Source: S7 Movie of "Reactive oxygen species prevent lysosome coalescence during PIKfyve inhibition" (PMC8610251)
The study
The authors treat cultured mouse RAW macrophages and human RPE (retinal pigment epithelium) cells with agents that raise reactive oxygen species (hydrogen peroxide, rotenone, CDNB, MCB), and examine lysosome size, number and movement, with or without inhibition of the lipid kinase PIKfyve.

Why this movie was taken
It is the vehicle-only control for the RPE lysosome-tracking experiments, to be compared with cells given the agents or the microtubule drug nocodazole. Lysosomes were loaded with Lucifer yellow, a fluid-phase dye taken up for 2 h and chased for 1 h; bright signal is dye in lysosomes (here including late endosomes and endolysosomes). Live spinning disc confocal, one mid-cell plane, about every 8 s for about 6 min; printed clock 0:00:00 to 0:06:03. Single greyscale panel, scale bar 10 µm. The thin grey lines are not explained in the caption; they are probably tracks drawn by the Imaris tracking software used for analysis, not cell structures.

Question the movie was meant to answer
How, if at all, do lysosomes move in an RPE cell given vehicle only, in terms of speed, track length and displacement?

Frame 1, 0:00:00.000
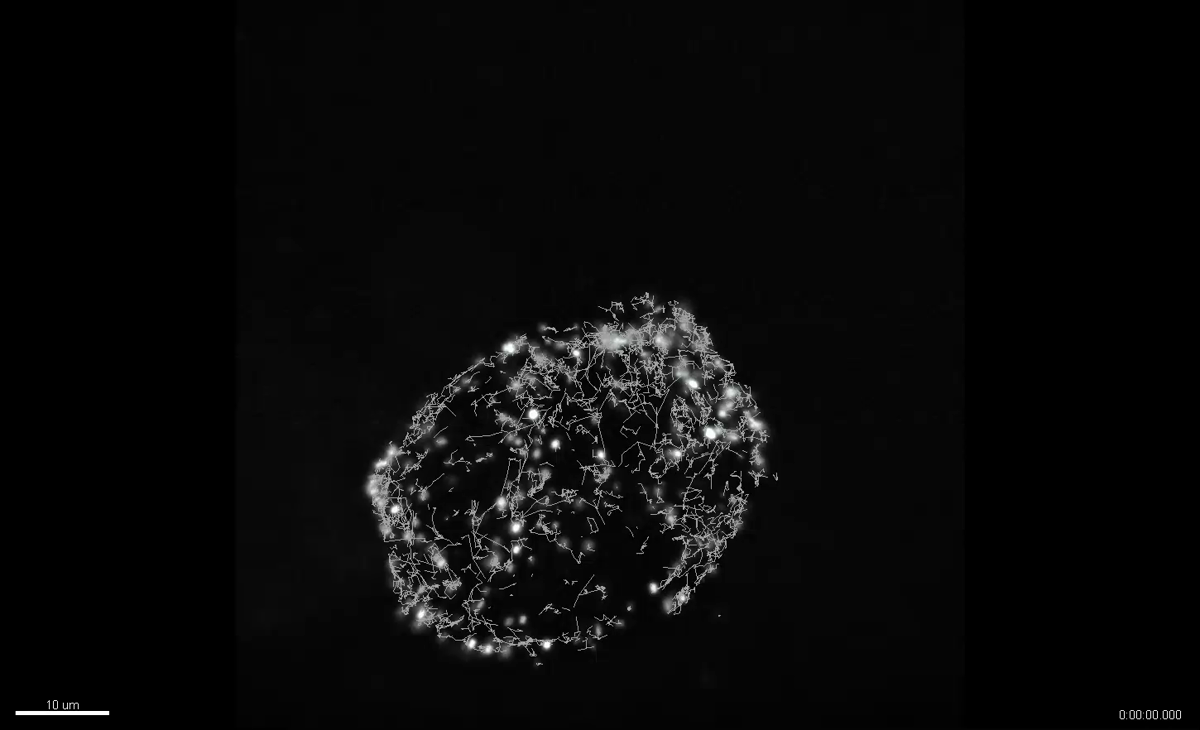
This RPE cell is holding Lucifer yellow in its lysosomes: it took the dye up with fluid by endocytosis, and the 1 h chase carried it through endosomes into the degradative compartments. Lysosomes are known from other work to travel along microtubules, with kinesins pulling them outward, often through Arl8, and dynein pulling them inward, often through Rab7. Pauses, tethering to other organelles and a crowded cytoplasm interrupt these runs. Movement also brings lysosomes together to fuse and apart after fission, and PIKfyve, which makes PtdIns(3,5)P2, supports the fission side. This vehicle-only cell sets the baseline against which oxidants and nocodazole will be judged.

At the start the lysosomes are many, separate and small, mostly around a micrometre across as blurred by the optics, with no large swollen vacuoles. They crowd the cell margin, while fewer lie in the interior, part of which is probably occupied by the nucleus. Dimmer, hazier ones may hold less dye or sit out of the focal plane.

A single frame cannot show motion. The lines, if whole-movie tracks, suggest mostly short, tangled local paths with a few longer, straighter runs, though at 8 s sampling some straight segments could be linking errors between neighbouring lysosomes.

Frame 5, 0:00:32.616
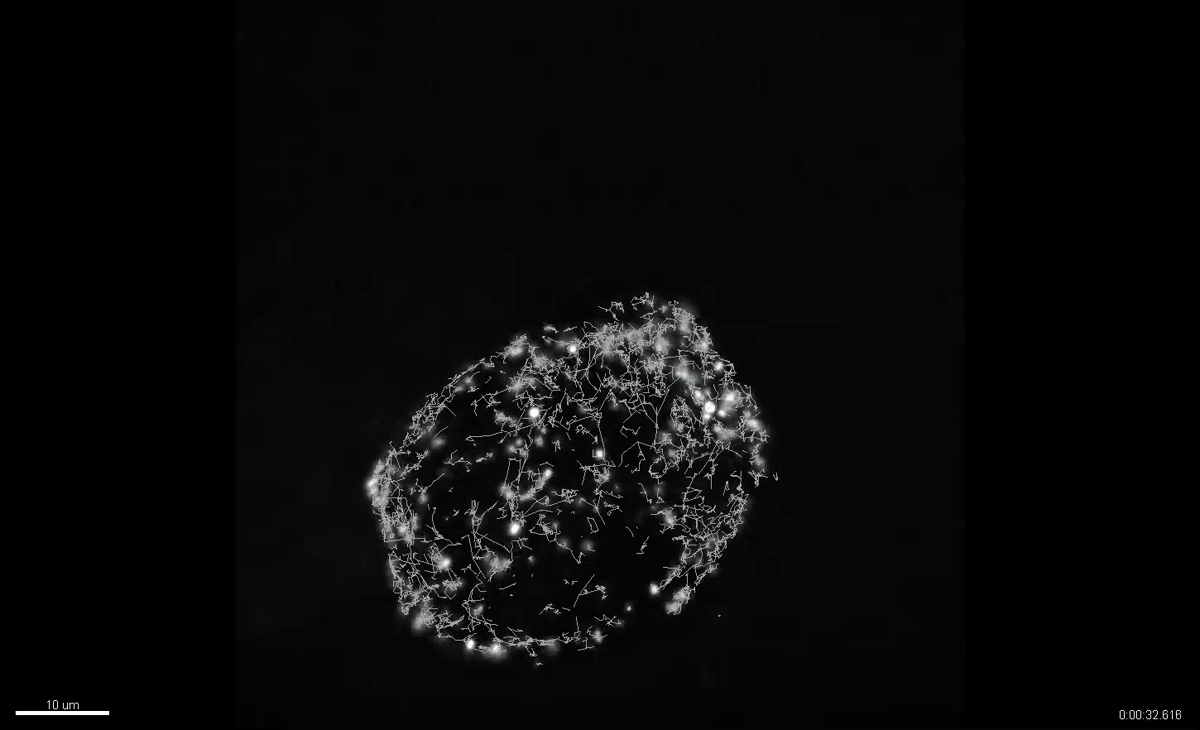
Lysosomes in this untreated cell are moving, but unevenly: some stay almost parked while others travel, as expected if motor-driven runs alternate with tethering or confinement. Several bright interior lysosomes barely shift over 32 s. By contrast, a large bright one near the crowded margin holds still for the first 8 s or so, then moves along the edge toward neighbouring lysosomes. It covers almost 3 µm, more than half of it in the last 8 s, at about 0.2 µm/s. Averaging over 8 s hides faster bursts and reversals, so motor speed could be higher.

The lysosomes there now lie close together, but contact cannot be told from fusion at this resolution. In the interior, a dim curved signal gains a bright end in the last 8 s, just as a compact lysosome about 2.5 µm away, which had begun edging toward it, disappears. That lysosome may have run onto the curve at about 0.3 µm/s, although a tubulating lysosome or several in a row on one microtubule would look similar. Other interior lysosomes fade or vanish, more likely by leaving the focal plane than by losing dye. None swells visibly.

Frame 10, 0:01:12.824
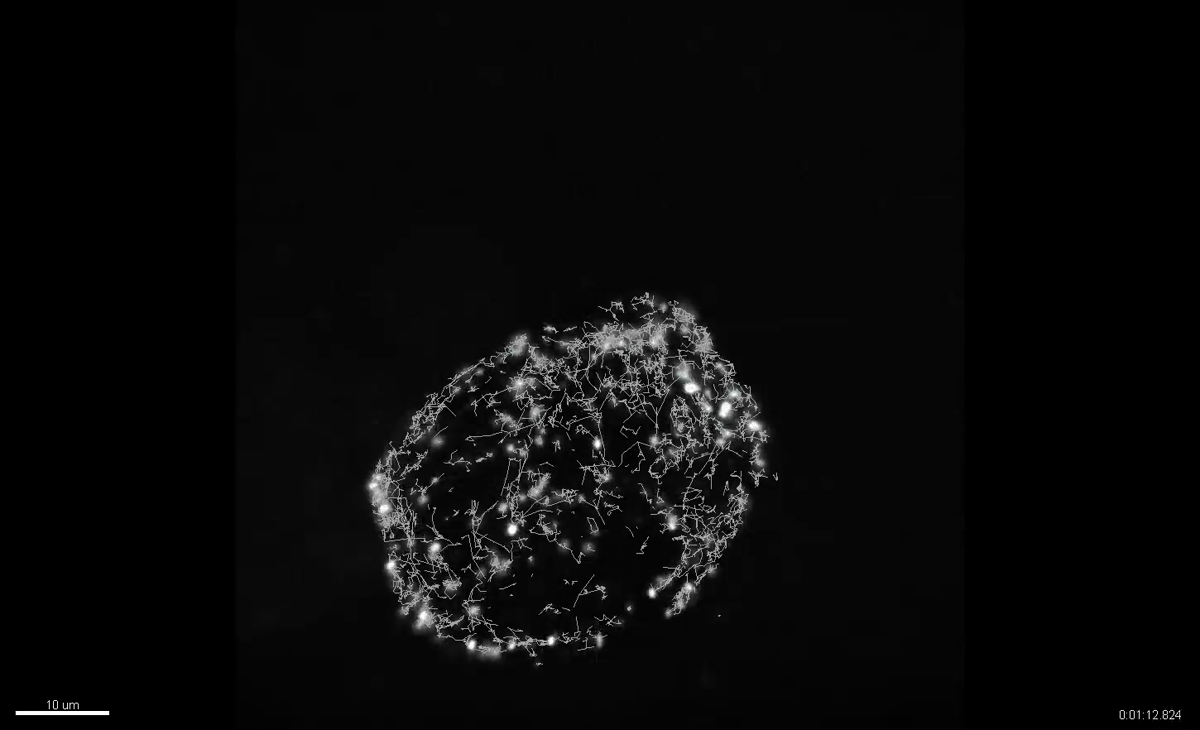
Lysosomes in this vehicle-treated cell alternate between runs and pauses. The large marginal lysosome does not stop beside the neighbours it approached: it runs on along the edge in the same direction, covering almost 3 µm in 16 s before staying put. With its earlier travel, that makes a run of about 5 µm in 40 s, long and directed enough to suit motors on microtubules better than diffusion. A smaller interior one advances nearly 2 µm, then backs up about 0.7 µm and pauses, so its path exceeds its displacement. Opposing kinesin and dynein would explain such a reversal, though neither is visible here.

The fastest move is in the sparse interior: a lysosome comes into view, waits about 8 s, then covers roughly 4 µm toward the margin in the next 8 s. That is near 0.5 µm/s, if it is one organelle, and again suits microtubule transport. It then disappears, by leaving focus or joining a bright neighbour.

Another interior lysosome stays nearly still, then dims within 8 s, probably by leaving the plane, although dye release cannot be excluded. The bright end of the curved signal shifts almost 2 µm further along it, then dims, which favours a passing lysosome over a stable tubule.

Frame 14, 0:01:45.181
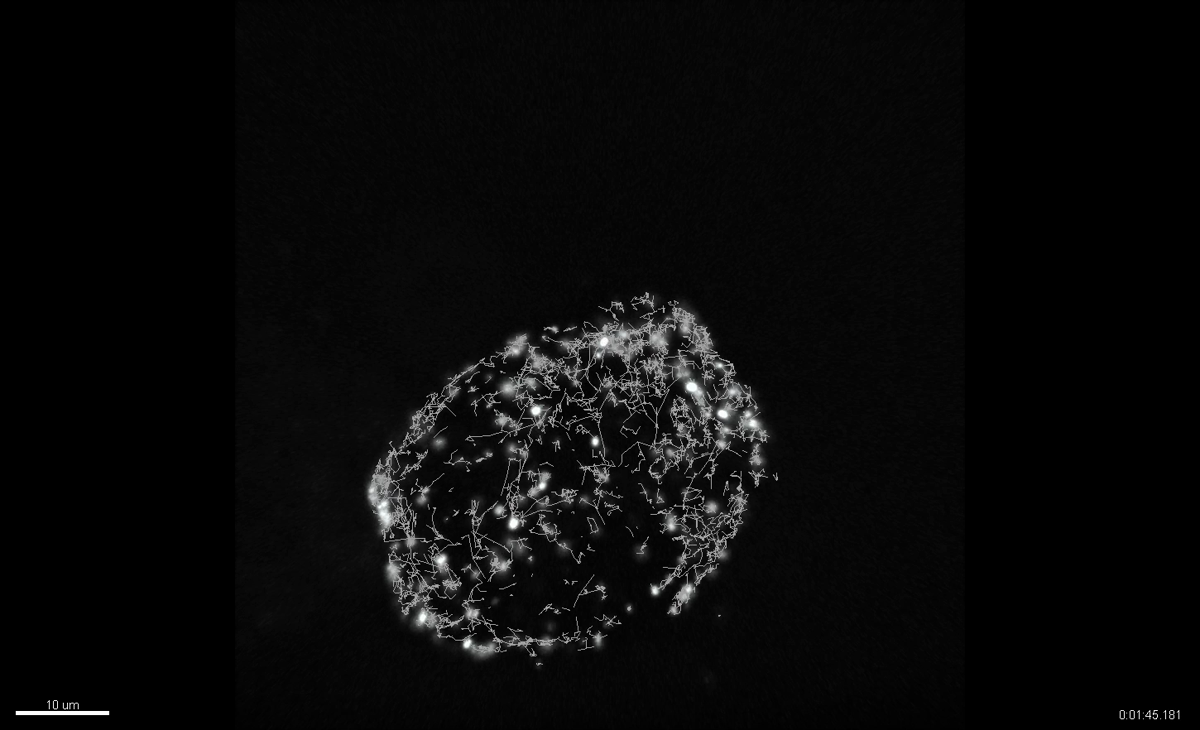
Most lysosomes here jostle within about a micrometre of where they were, and no clear long run stands out. Two bright interior lysosomes drift by about a micrometre or less and partly return, and the large one near the crowded margin stays put. Tethering, brief opposing motor pulls or confinement in crowded cytoplasm could all do this.

Other lysosomes probably cross the imaged plane. One interior lysosome brightens almost in place over 16–24 s, while at the lower margin one vanishes and another blurs to haze. Focus changes explain this more simply than dye transfer, and mean that a single plane shortens tracks and underestimates travel.

Near the upper margin, a bright lysosome brightens, and a smaller spot becomes distinct beside it, the gap widening to roughly 1.5 µm. This could be fission or merely two neighbours parting.

A bright spot reappears on the curved signal, now partway along it rather than at its end, and persists for about 16 s. My earlier preference for a passing lysosome is weakened: a lysosome pausing there, a swelling on a tubule or a parked row are all possible.

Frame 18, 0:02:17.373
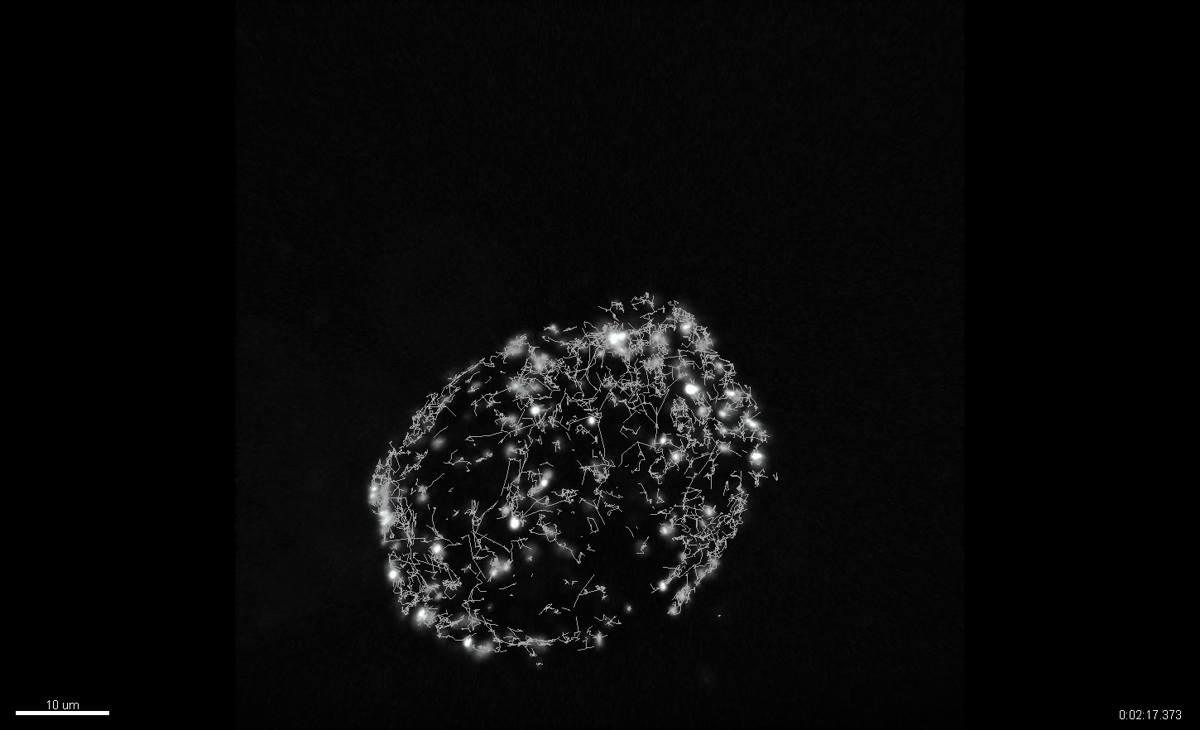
Lysosomes make directed runs in this interval, while many neighbours stay parked, so the cell moves them individually. The clearest case is an interior lysosome that waits about 16 s, edges upward by about half a micrometre, then covers roughly 1.7 µm in the last 8 s (about 0.2 µm/s). A faster candidate leaves the crowded region near the margin, and a bright lysosome stands at the edge about 16 s later, nearly 6 µm away. An elongated signal lies between the two positions midway, which suits a motor-driven outward run, probably by kinesin. The link is inferred: a dimmer lysosome already sat at the end point, and it could have brightened by coming into focus.

Near the upper margin, the bright lysosome shifts and ends as a two-lobed cluster with neighbours, either docking or merely overlapping. The smaller spot beside it barely moves, so their separation does not establish fission.

The curved signal keeps its bright spot partway along throughout, so anything passing along it has stopped; a parked lysosome, a parked row or a tubule fits. Other lysosomes appear in the sparse interior and linger, probably having entered focus.

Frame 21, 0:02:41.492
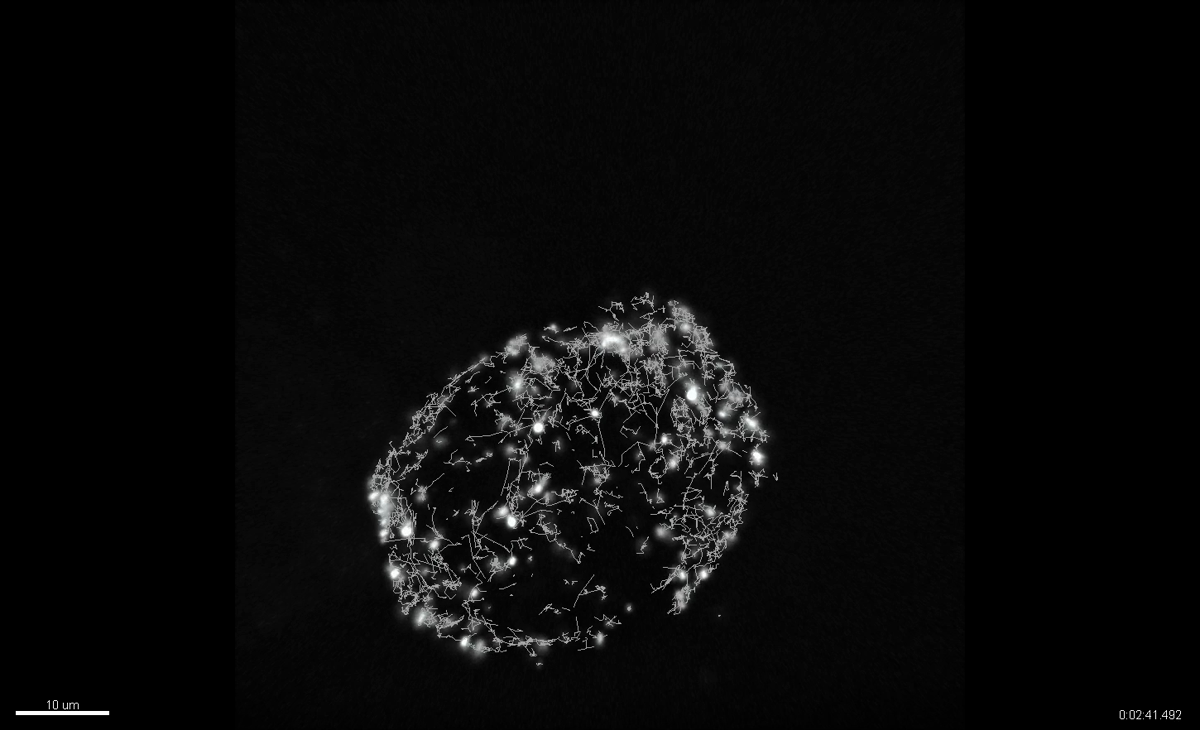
Lysosomes here keep mixing local shuttling with directed travel. One interior lysosome edges upward about 0.5 µm, drops back almost 2 µm within 8 s (about 0.2 µm/s), then slows, as a switch between opposing motors would produce. Below it, two close, hazy lysosomes part from about 1.5 to 5 µm. One stays local; the other, if linked correctly, heads steadily toward the lower margin, covering roughly 3 µm in 24 s. Late fission followed by transport is possible, but so are two overlapping neighbours separating.

Another bright lysosome stays parked, with a dimmer companion close beside it throughout, suggesting tethering or docking without visible fusion. Beside the left margin, a bright lysosome appears within 8 s; it either moved inward about 2 µm or entered focus.

The upper marginal cluster dims and rebrightens, favouring focus change over dye loss. The curved signal loses its bright spot, then regains it about 1 µm lower, so a lysosome moving along a dimmer elongated structure is again plausible.

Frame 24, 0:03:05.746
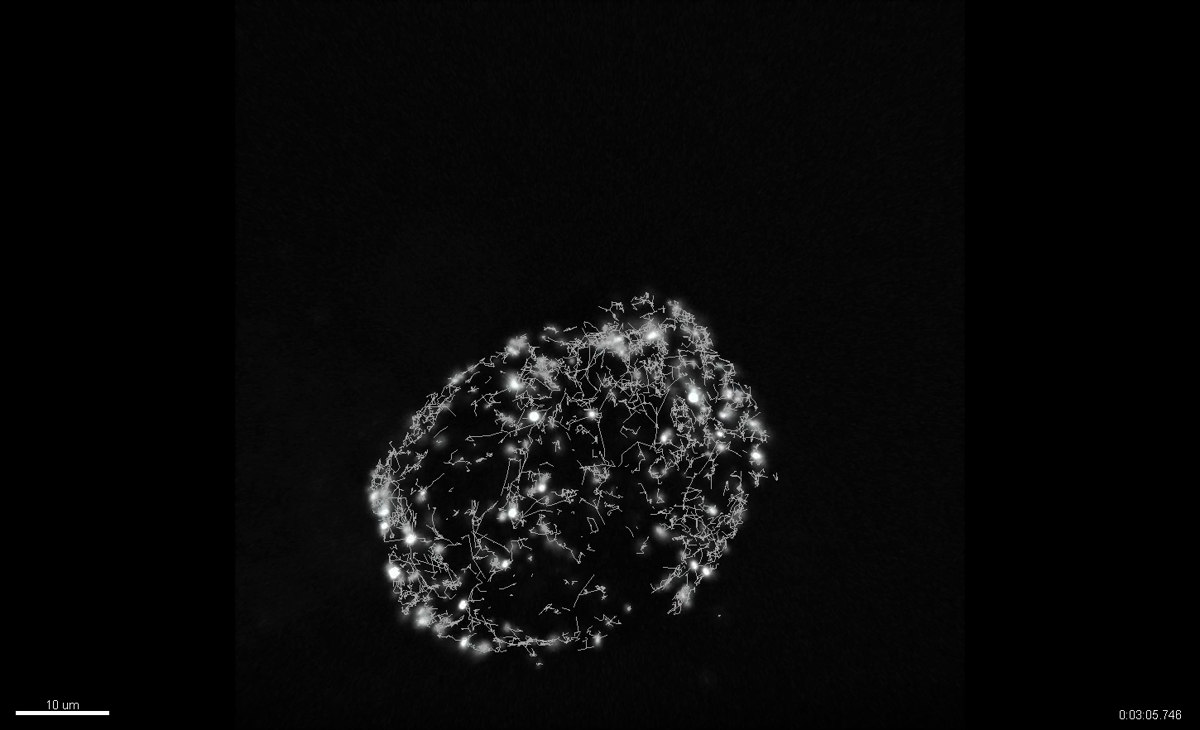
Lysosomes in this cell again divide between travellers and parked neighbours. The clearest run is in the upper marginal cluster: its bright signal first draws into one compact spot, then shifts along the margin by about 2 µm in 8 s and 1.5 µm in the next 8 s (about 0.2–0.3 µm/s). The spot looks stretched partway and leaves dimmer signal behind. A motor-driven lysosome pulling out of a cluster fits best; fission is possible, but parting neighbours would look the same.

The lysosome heading for the lower margin slows to about 0.1 µm/s, then stops. The bright one I called parked beside a dim companion jumps over 1 µm in 8 s, then drifts back toward it, so tethering, if present, is loose. Another interior lysosome waits about 8 s, then gains speed toward the upper margin, covering over 1 µm. Near the lower right margin, two lysosomes close from about 2.3 to 1.5 µm but remain separate, with no fusion seen.

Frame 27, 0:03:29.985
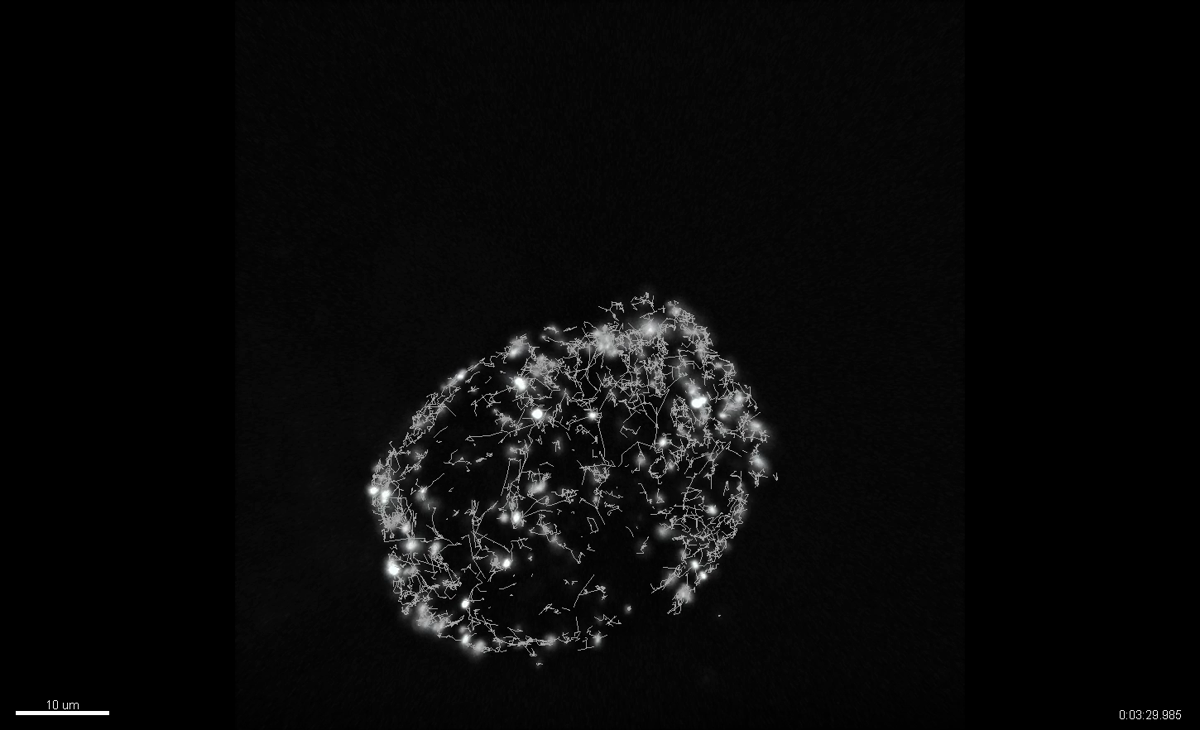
Two lysosomes in this cell come together and stay together while most others only jostle, so short approaches now dominate over long runs. Near the upper right margin, a large bright lysosome shifts about 0.7 µm as a smaller one becomes visible roughly 1.3 µm away. Eight seconds later they form one elongated, two-lobed signal, which persists to the end. Docking is plausible, perhaps leading to fusion, but the two lobes and the absence of any visible content mixing leave mere overlap possible.

At the left margin, a lysosome creeps along the edge by nearly 2 µm in 24 s, at under 0.1 µm/s, toward a neighbour. That suits brief motor pulls interrupted by tethering better than one sustained run, although constrained diffusion could contribute.

The lysosome that had run along the upper margin fades to a haze over 16 s, as do one at the right margin and one in the interior. Spreading while dimming favours departure from focus over dye loss, and would cut their tracks short.

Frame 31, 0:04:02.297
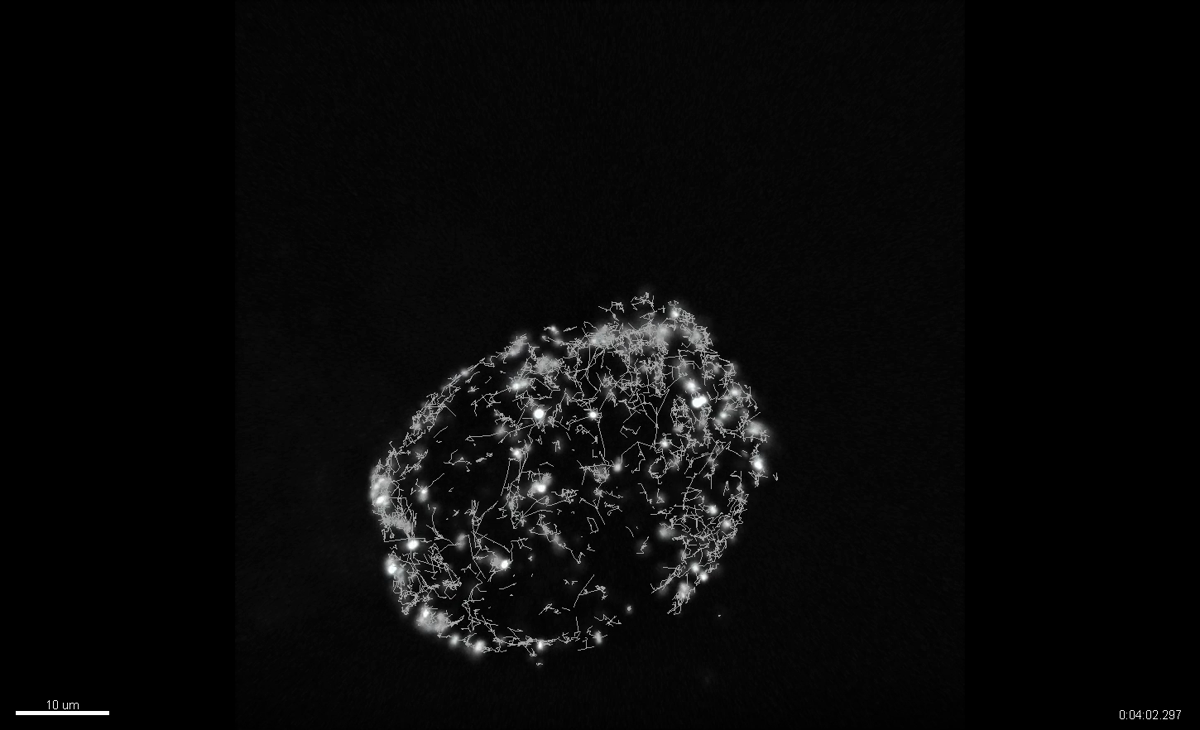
A few lysosomes still relocate within seconds while their neighbours stay parked, so this cell's transport remains selective rather than a general drift. Just inside the left margin, a hazy lysosome stays put for about 16 s, then moves inward by roughly 2 µm and 1.5 µm in successive 8 s steps (about 0.2 µm/s), as a dynein-driven run would, though the motor is not seen. Two bright lysosomes nearer the upper margin barely move, suggesting tethering.

Deeper inside, a bright lysosome beside a dimmer companion is lost within 8 s, and the bright spot on the curved signal, about 4 µm away, returns and stays for 24 s. It comes back where it had been before it dimmed, so one lysosome leaving focus while another re-enters fits better than a run between the two places.

The left-marginal lysosome reaches its neighbour and they become one signal, which then dims to haze, so fusion cannot be confirmed. The upper-right pair stays elongated for the whole interval, favouring prolonged docking or overlap over full fusion. Another lysosome near the upper margin elongates sideways, then dims with a hazy extension; fission is possible, but so is a neighbour passing. A left-side interior lysosome blurs and sharpens again in place, supporting focus change over dye loss.

